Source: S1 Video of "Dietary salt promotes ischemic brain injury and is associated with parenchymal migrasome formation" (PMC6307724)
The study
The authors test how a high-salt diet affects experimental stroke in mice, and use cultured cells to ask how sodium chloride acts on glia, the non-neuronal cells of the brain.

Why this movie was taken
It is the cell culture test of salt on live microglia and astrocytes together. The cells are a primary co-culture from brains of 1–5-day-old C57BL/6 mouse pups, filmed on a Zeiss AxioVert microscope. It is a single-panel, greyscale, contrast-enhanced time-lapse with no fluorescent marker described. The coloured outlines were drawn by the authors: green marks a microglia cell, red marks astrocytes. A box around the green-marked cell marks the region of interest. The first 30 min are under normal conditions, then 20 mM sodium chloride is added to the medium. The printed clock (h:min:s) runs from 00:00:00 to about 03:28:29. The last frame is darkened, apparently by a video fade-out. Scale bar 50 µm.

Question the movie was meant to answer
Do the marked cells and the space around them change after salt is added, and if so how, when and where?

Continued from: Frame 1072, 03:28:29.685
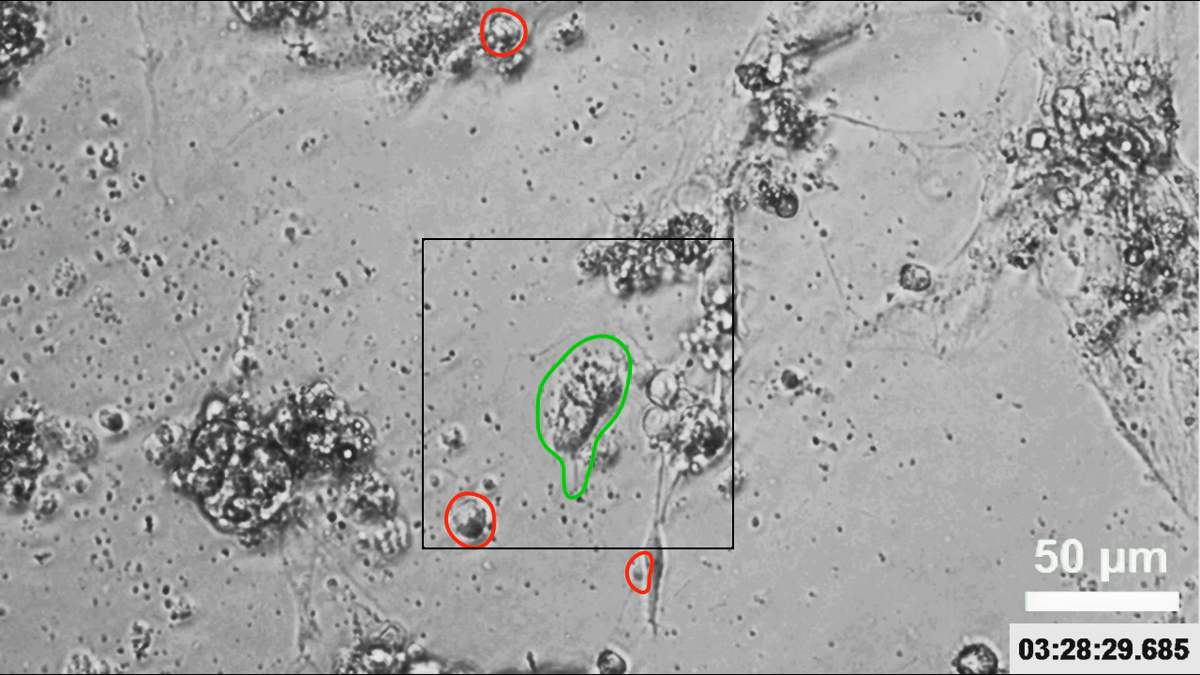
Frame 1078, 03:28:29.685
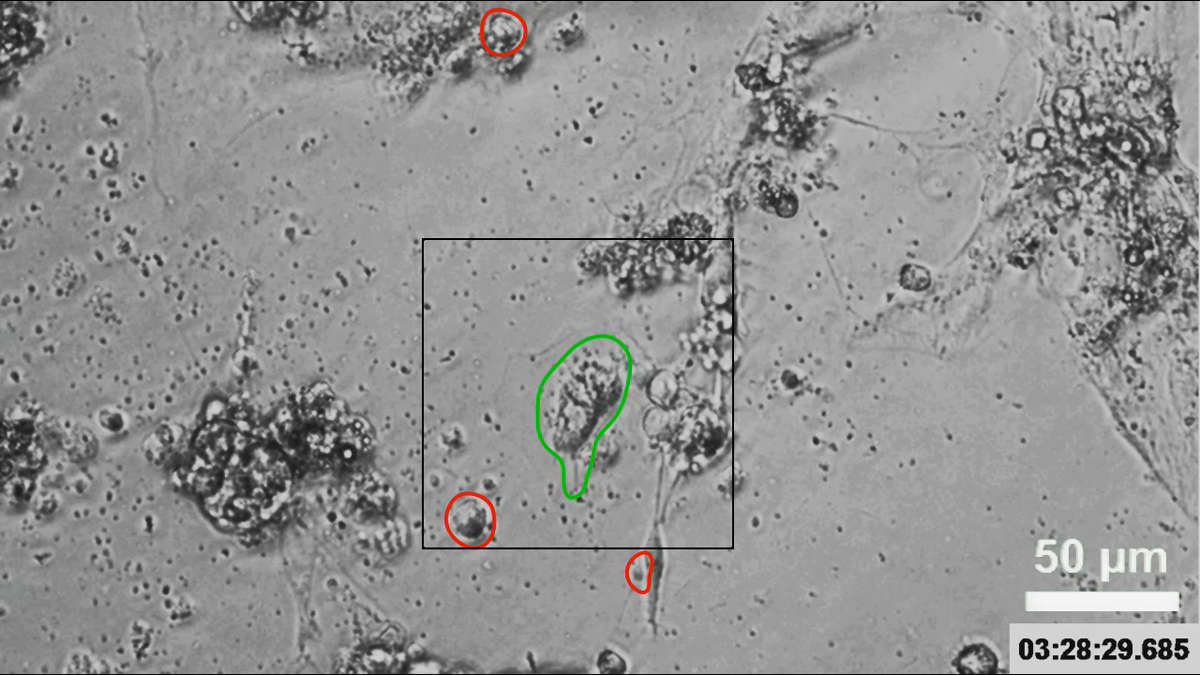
The glia show no further response here, because this is the same held image growing slightly darker while the clock stays at 03:28:29. The microglia's granules and tail, the clear spheres beside it and the beaded cord all keep their places. This stillness therefore says nothing about whether the cells have settled, stopped moving or died, and the uniform dimming is the video fade rather than a loss of cell contrast.

One caution concerns the lowest outline, which encloses a small body against an extended spindle. The astrocyte followed there was a ball beside a separate leaf-shaped cell until about 180 minutes, and at 183 the ball overlay that cell as the spindle lengthened. The outlined body may be a different, smaller fragment, and the astrocyte may be part of the spindle, so the case for retraction is weaker there than for the upper and lower-left astrocytes. The sheet's collapse into a cord during salt exposure is also clear, but its cause is still open.

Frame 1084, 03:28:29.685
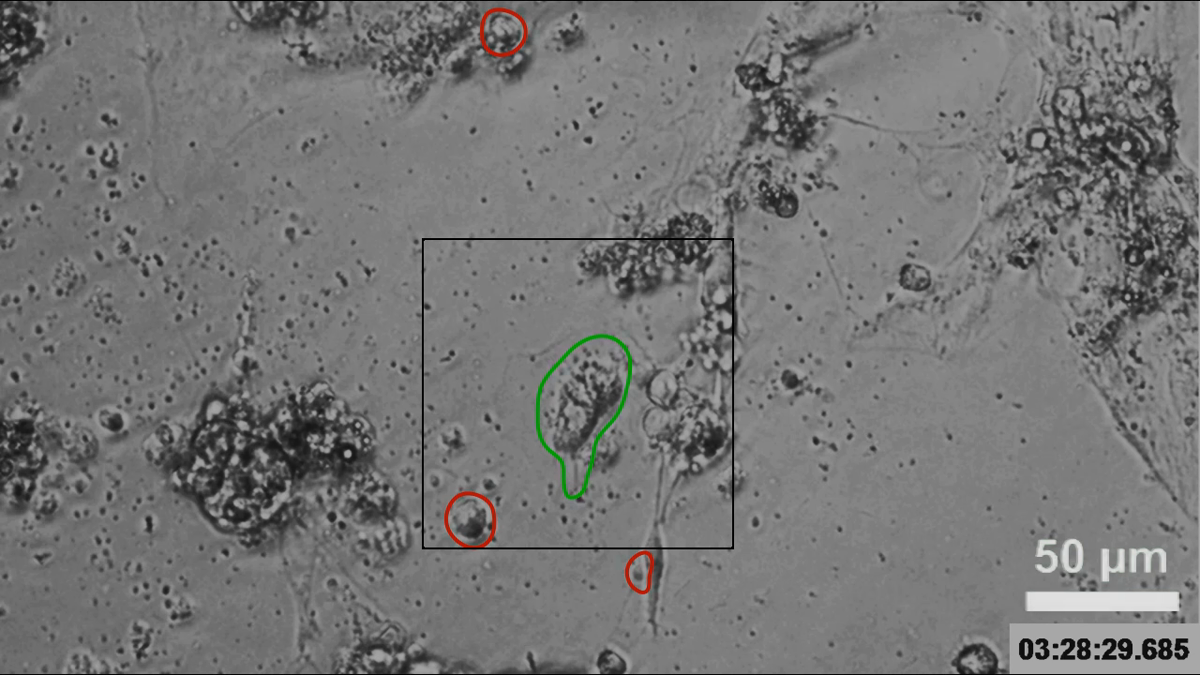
The glia do nothing new here, because the clock is still held at 03:28:29 and the same final image only dims further. The microglia's granules and tail, the clear spheres beside it, the neighbouring cord and the large vacuolated cluster to its left all keep their exact places, so the dimming is the video fade and carries no information about cell health or survival.

The record therefore ends about three hours into salt, with the microglia still attached and polarised and the sheet beside it drawn into a cord. Whether the glia would have re-spread, as the microglia did after its earlier rounding, or gone on to detach and die is not shown. Recovery after returning the cells to normal medium, or a dish given an equal osmotic load without sodium, would help separate reversible salt stress from a culture already in decline.

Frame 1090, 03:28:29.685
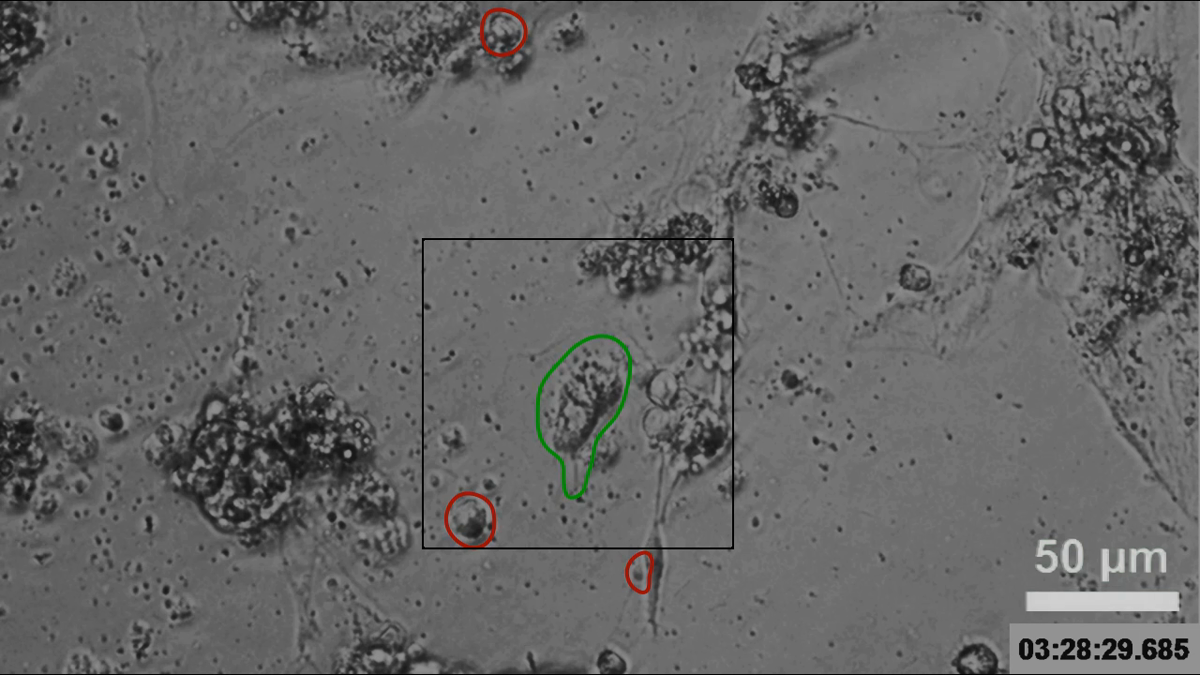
The glia show nothing further, because the clock remains at 03:28:29 and the same final image simply darkens. The microglia with its tail, the clear spheres beside it, the outlined astrocytes and the large vacuolated cluster all keep their places, so the dimming is still the video fade and says nothing about whether the cells have settled, recovered or begun to die.

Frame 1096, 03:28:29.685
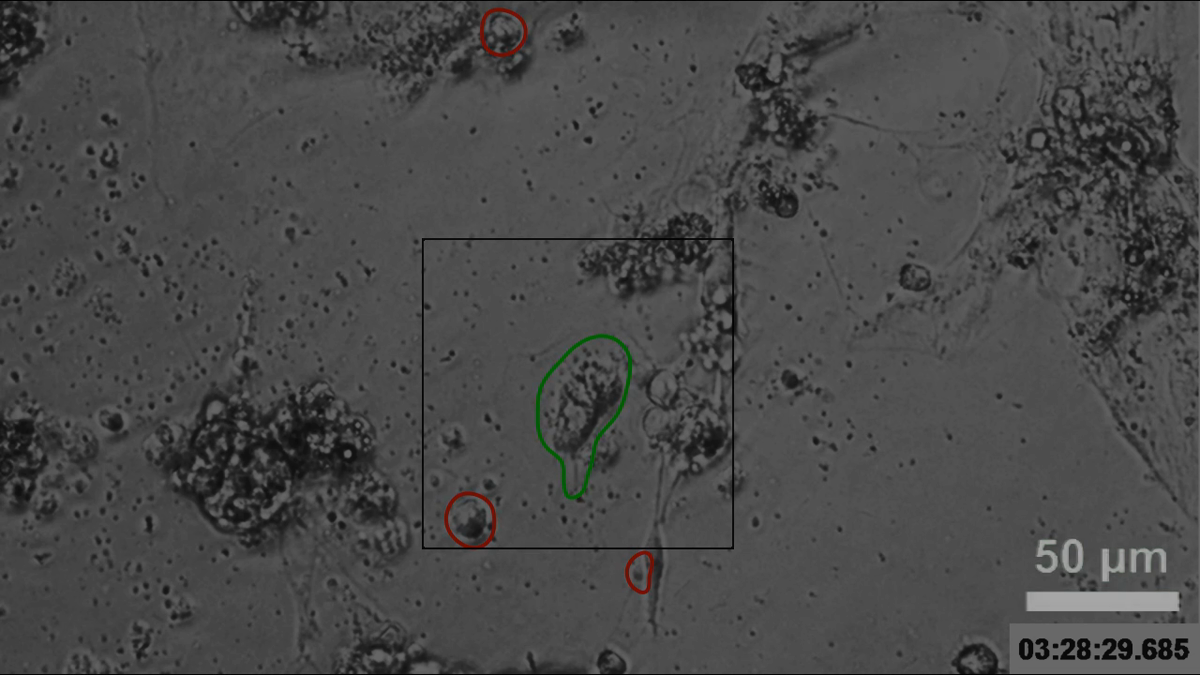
The glia do not change over this interval, because the clock is still held at 03:28:29 and the same final image fades further. The marked microglia keeps its granules and tail, and the clear spheres, the cord beside it and the vacuolated cluster to its left stay exactly in place. Even the loose debris is motionless, which confirms a held image rather than cells that have stopped crawling. The dimming therefore says nothing about cell survival, and the biological record still ends about three hours into salt with its cause unresolved.

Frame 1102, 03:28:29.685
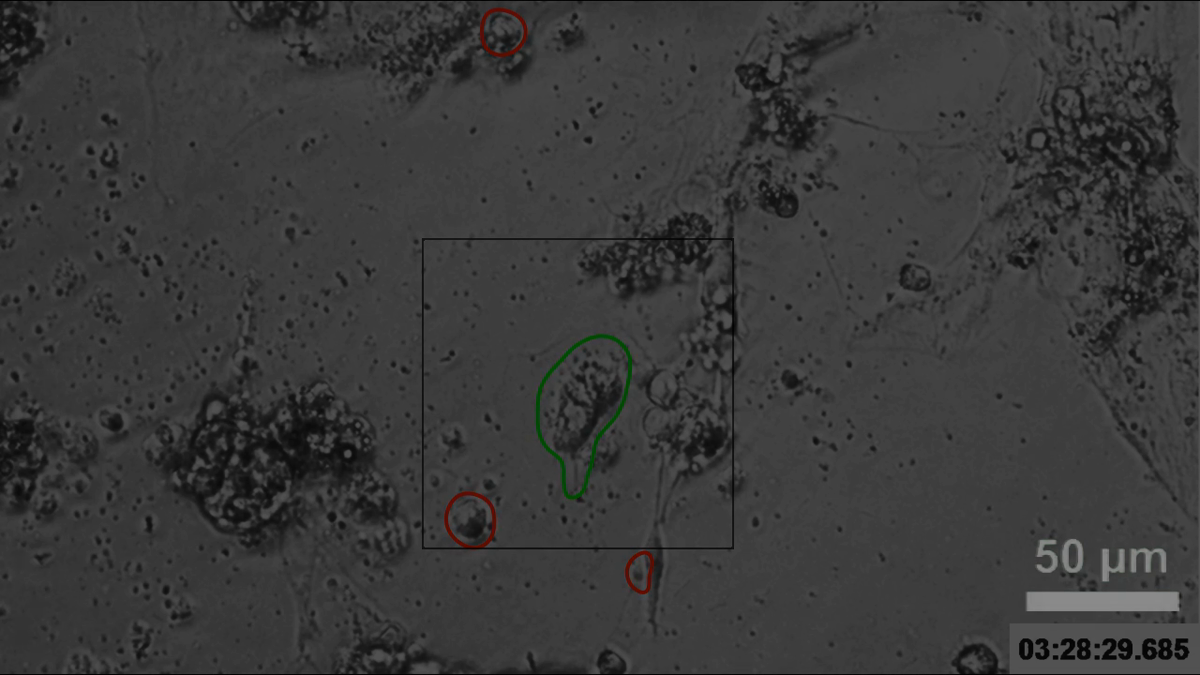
The glia do not change over this interval: the clock stays at 03:28:29 and the same final image darkens, with the microglia's granules and tail, the clear spheres beside it and every vacuole of the large cluster held in place. The loss of brightness is the video fade, so it carries no information about cell survival.

The evidence therefore stops about three hours into salt. The marked microglia changed shape repeatedly but stayed attached, while the sheet beside it lost ground in abrupt steps, first opening bare substrate and later bringing material back toward the microglia. That sequence probably reflects contractile tension outlasting adhesion rather than prompt osmotic shrinkage. Glial reshaping was already under way before salt, so this dish alone cannot show that sodium caused it.

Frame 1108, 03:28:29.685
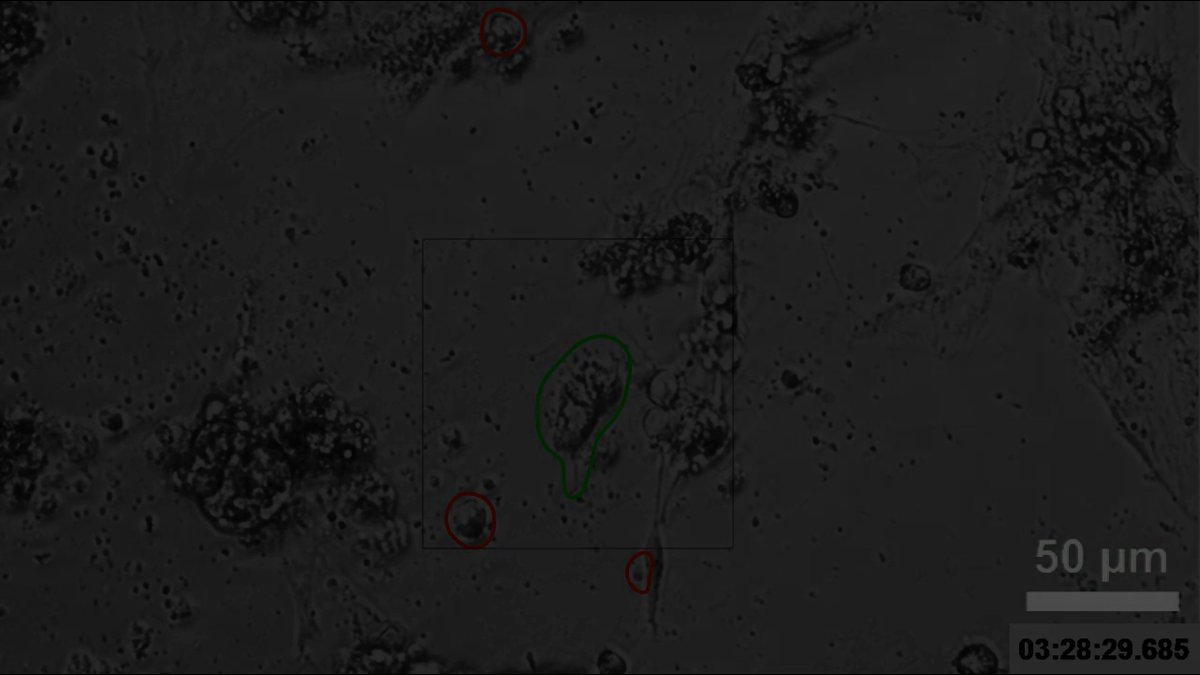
The glia do not change over this interval, because the clock is still held at 03:28:29 and the same final image darkens further. The microglia with its tail, the clear spheres beside it and the straight, taut margin of the distant sheet all stay in place, and the scale bar dims along with the cells, so this is the video fade and says nothing about cell survival.

That distant margin, fixed at its last recorded position, is probably still under contractile load: a free edge pulled straight between anchored points usually means actomyosin tension is balanced by adhesion that has not yet failed. Whether it would later have released, as the sheet beside the microglia did, is not shown.

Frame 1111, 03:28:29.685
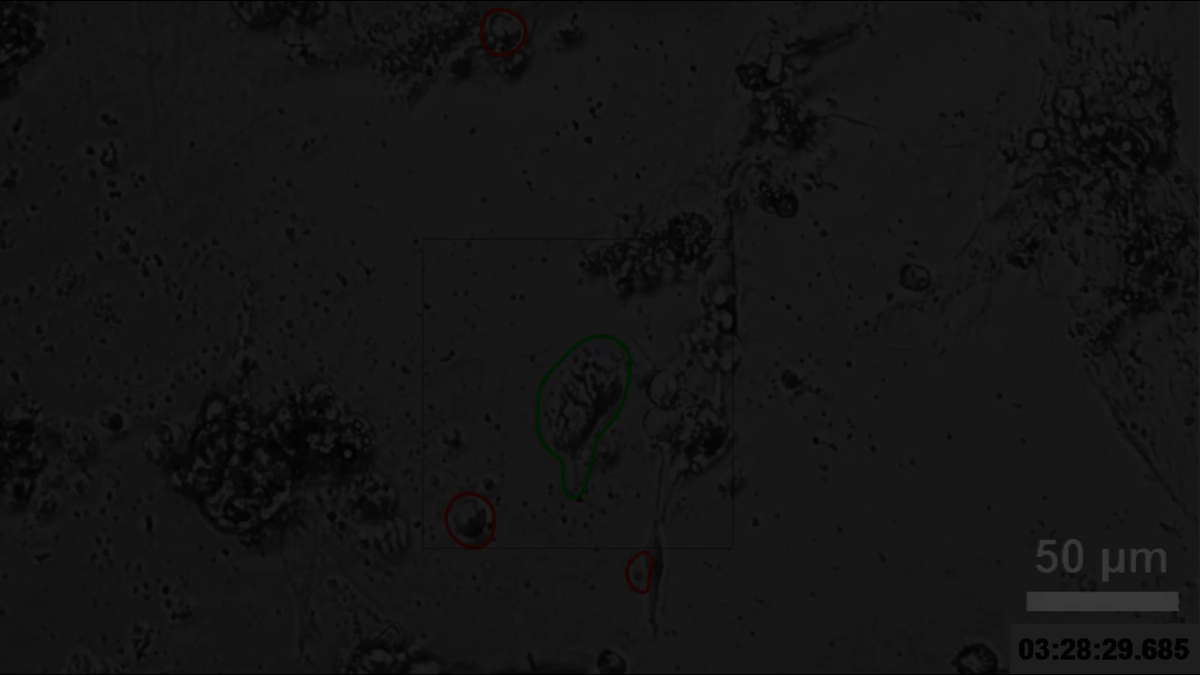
The glia do not change over this interval, because the clock is still held at 03:28:29 and the same final image darkens further. The microglia with its tail, the clear spheres beside it and the distant sheet's margin keep their places. The finest processes, such as the thin strand running right from the upper cluster, become harder to see only because the video fade swallows faint contrast, so their loss is not retraction.

I leaned too far in saying the distant margin is probably still under load: its straight edge and the fine lines running alongside it fit aligned actin cables under tension, but shape alone cannot measure force, and only recoil after cutting or relaxation after blocking myosin would show it.

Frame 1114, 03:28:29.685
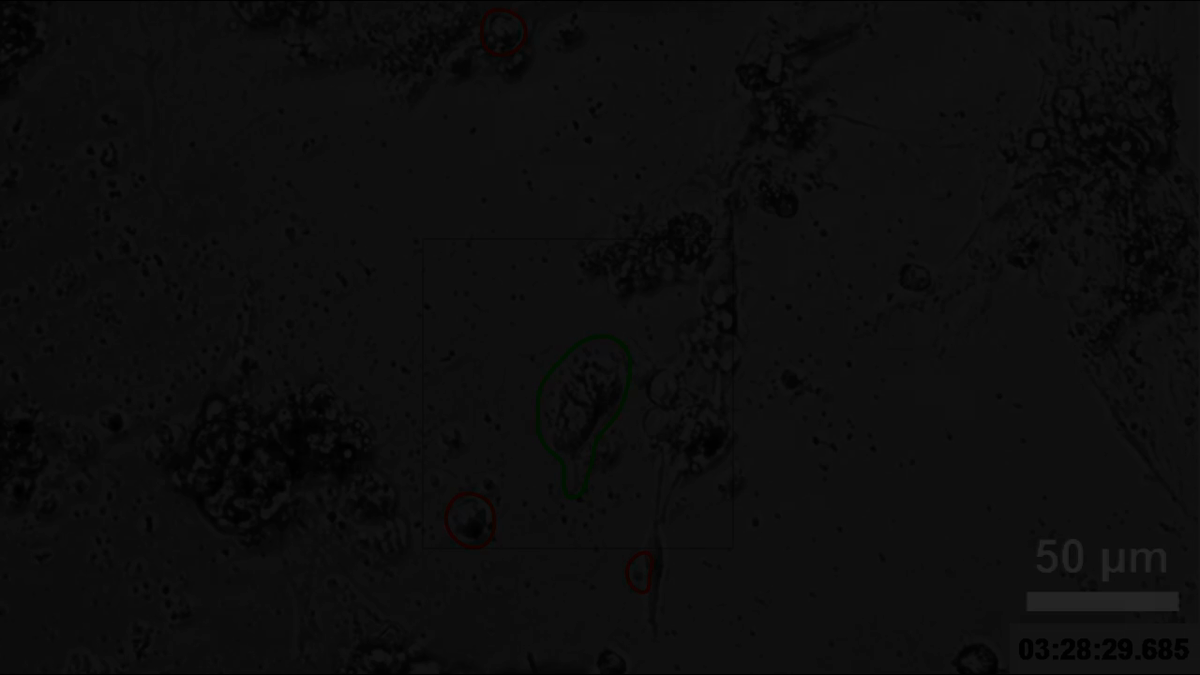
The glia do not change over this interval: the clock is still held at 03:28:29, and the microglia with its tail, the clear spheres beside it and the distant sheet's margin all keep their places as the same final image fades almost to black. The dimming says nothing about cell survival.

The finished record also limits how strongly salt can be blamed. Abrupt detachments or recoils fall into about five episodes in roughly three hours of salt (near 45, 60, 110, 169 and 195 minutes), or one every 35 minutes or so. The half-hour baseline had one too, the sheet margin that sprang back at 10 to 14 minutes. The visible rate therefore did not clearly rise after salt, although the count is small and some later episodes moved cells farther. An untreated dish filmed for the same three hours would be needed to tell.

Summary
The microglia and astrocytes share a substrate, where adhesion, actin-driven protrusion and contractile tension probably set their shapes. The glia were already remodelling in the salt-free baseline (0 to roughly 27–30 min): the microglia probed and broadened, vacuolated cells crawled, and at 10–14 min a sheet margin sprang back, carrying a cell about 15 µm in three minutes. No sudden shrinkage followed salt addition, though a focus and position jump near 33 min could hide a small one. At 42–48 min the astrocyte below touched the microglia and then broke away, as a flat cell on its right let go. The microglia rounded by 69 min, regained an elongated shape by 105 min and kept reshaping with little travel.

The sheet on its right, perhaps astrocytic, recoiled into a cord at 108–111 min. The upper outlined astrocyte lost one long process and was drawn to another cluster at 162–171 min. Two sheets contracted at 193–197 min, when clear spheres appeared. At 208 min the microglia was still attached and tailed. The dimming afterwards is a video fade over a held image.

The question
The movie answers partly. The microglia rounds (01:08:59) and then repolarises. Its granule-filled area falls by about a fifth from its late-baseline peak, mainly as extensions are drawn in, but first and last outlines enclose similar areas, so lasting shrinkage is not shown. The outlined astrocytes go from branched cells, roughly 65–70 µm across (00:00:00), to bodies about 15 µm wide or less (03:28:29), at different times. The lower-left one detaches at 48 min, re-extends, and is round by about 177 min. The lower-right one rounds near 110 min, and the upper one keeps long processes until about 162 min. The lowest final outline may not be the original cell. Space opens below and to the right of the microglia mainly at 42–57 min. Below, it largely remains; on the right, cord material refills it from 111 min. These changes follow salt, but sheet retraction had begun before it, and without untreated and osmotically matched controls they cannot be attributed to sodium.

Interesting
1. Glia lose ground in jumps separated by slower change: one in the baseline (10–14 min) and about five episodes in three hours of salt, a similar rate. Adhesions may fail under stored actomyosin tension. I am moderately confident, since active retraction could look similar at one image every 90 seconds. Faster imaging of labelled adhesions, myosin inhibition and traction-force measurement, with and without salt, would test it.

2. Clear spheres about 10 µm wide appear beside the microglia during the last contraction and persist for about 12 min. Similar swellings then appear on the upper astrocyte and near the upper chain. They could be pressure-driven blebs or early membrane failure; my confidence in either is low. A membrane-impermeant DNA dye, annexin V and longer filming would help separate them.

3. The microglia's granules surround a clear centre from about 15 min, before salt, through 69 min. They fill it by 105 min, and it is clear again by 165 min. This may be repeated loss and recovery of polarity, with lysosomes repositioned around the nucleus. I am confident of the shape changes but not of granule identity. Lysosome, nuclear and microtubule labels, with and without salt, would test this.

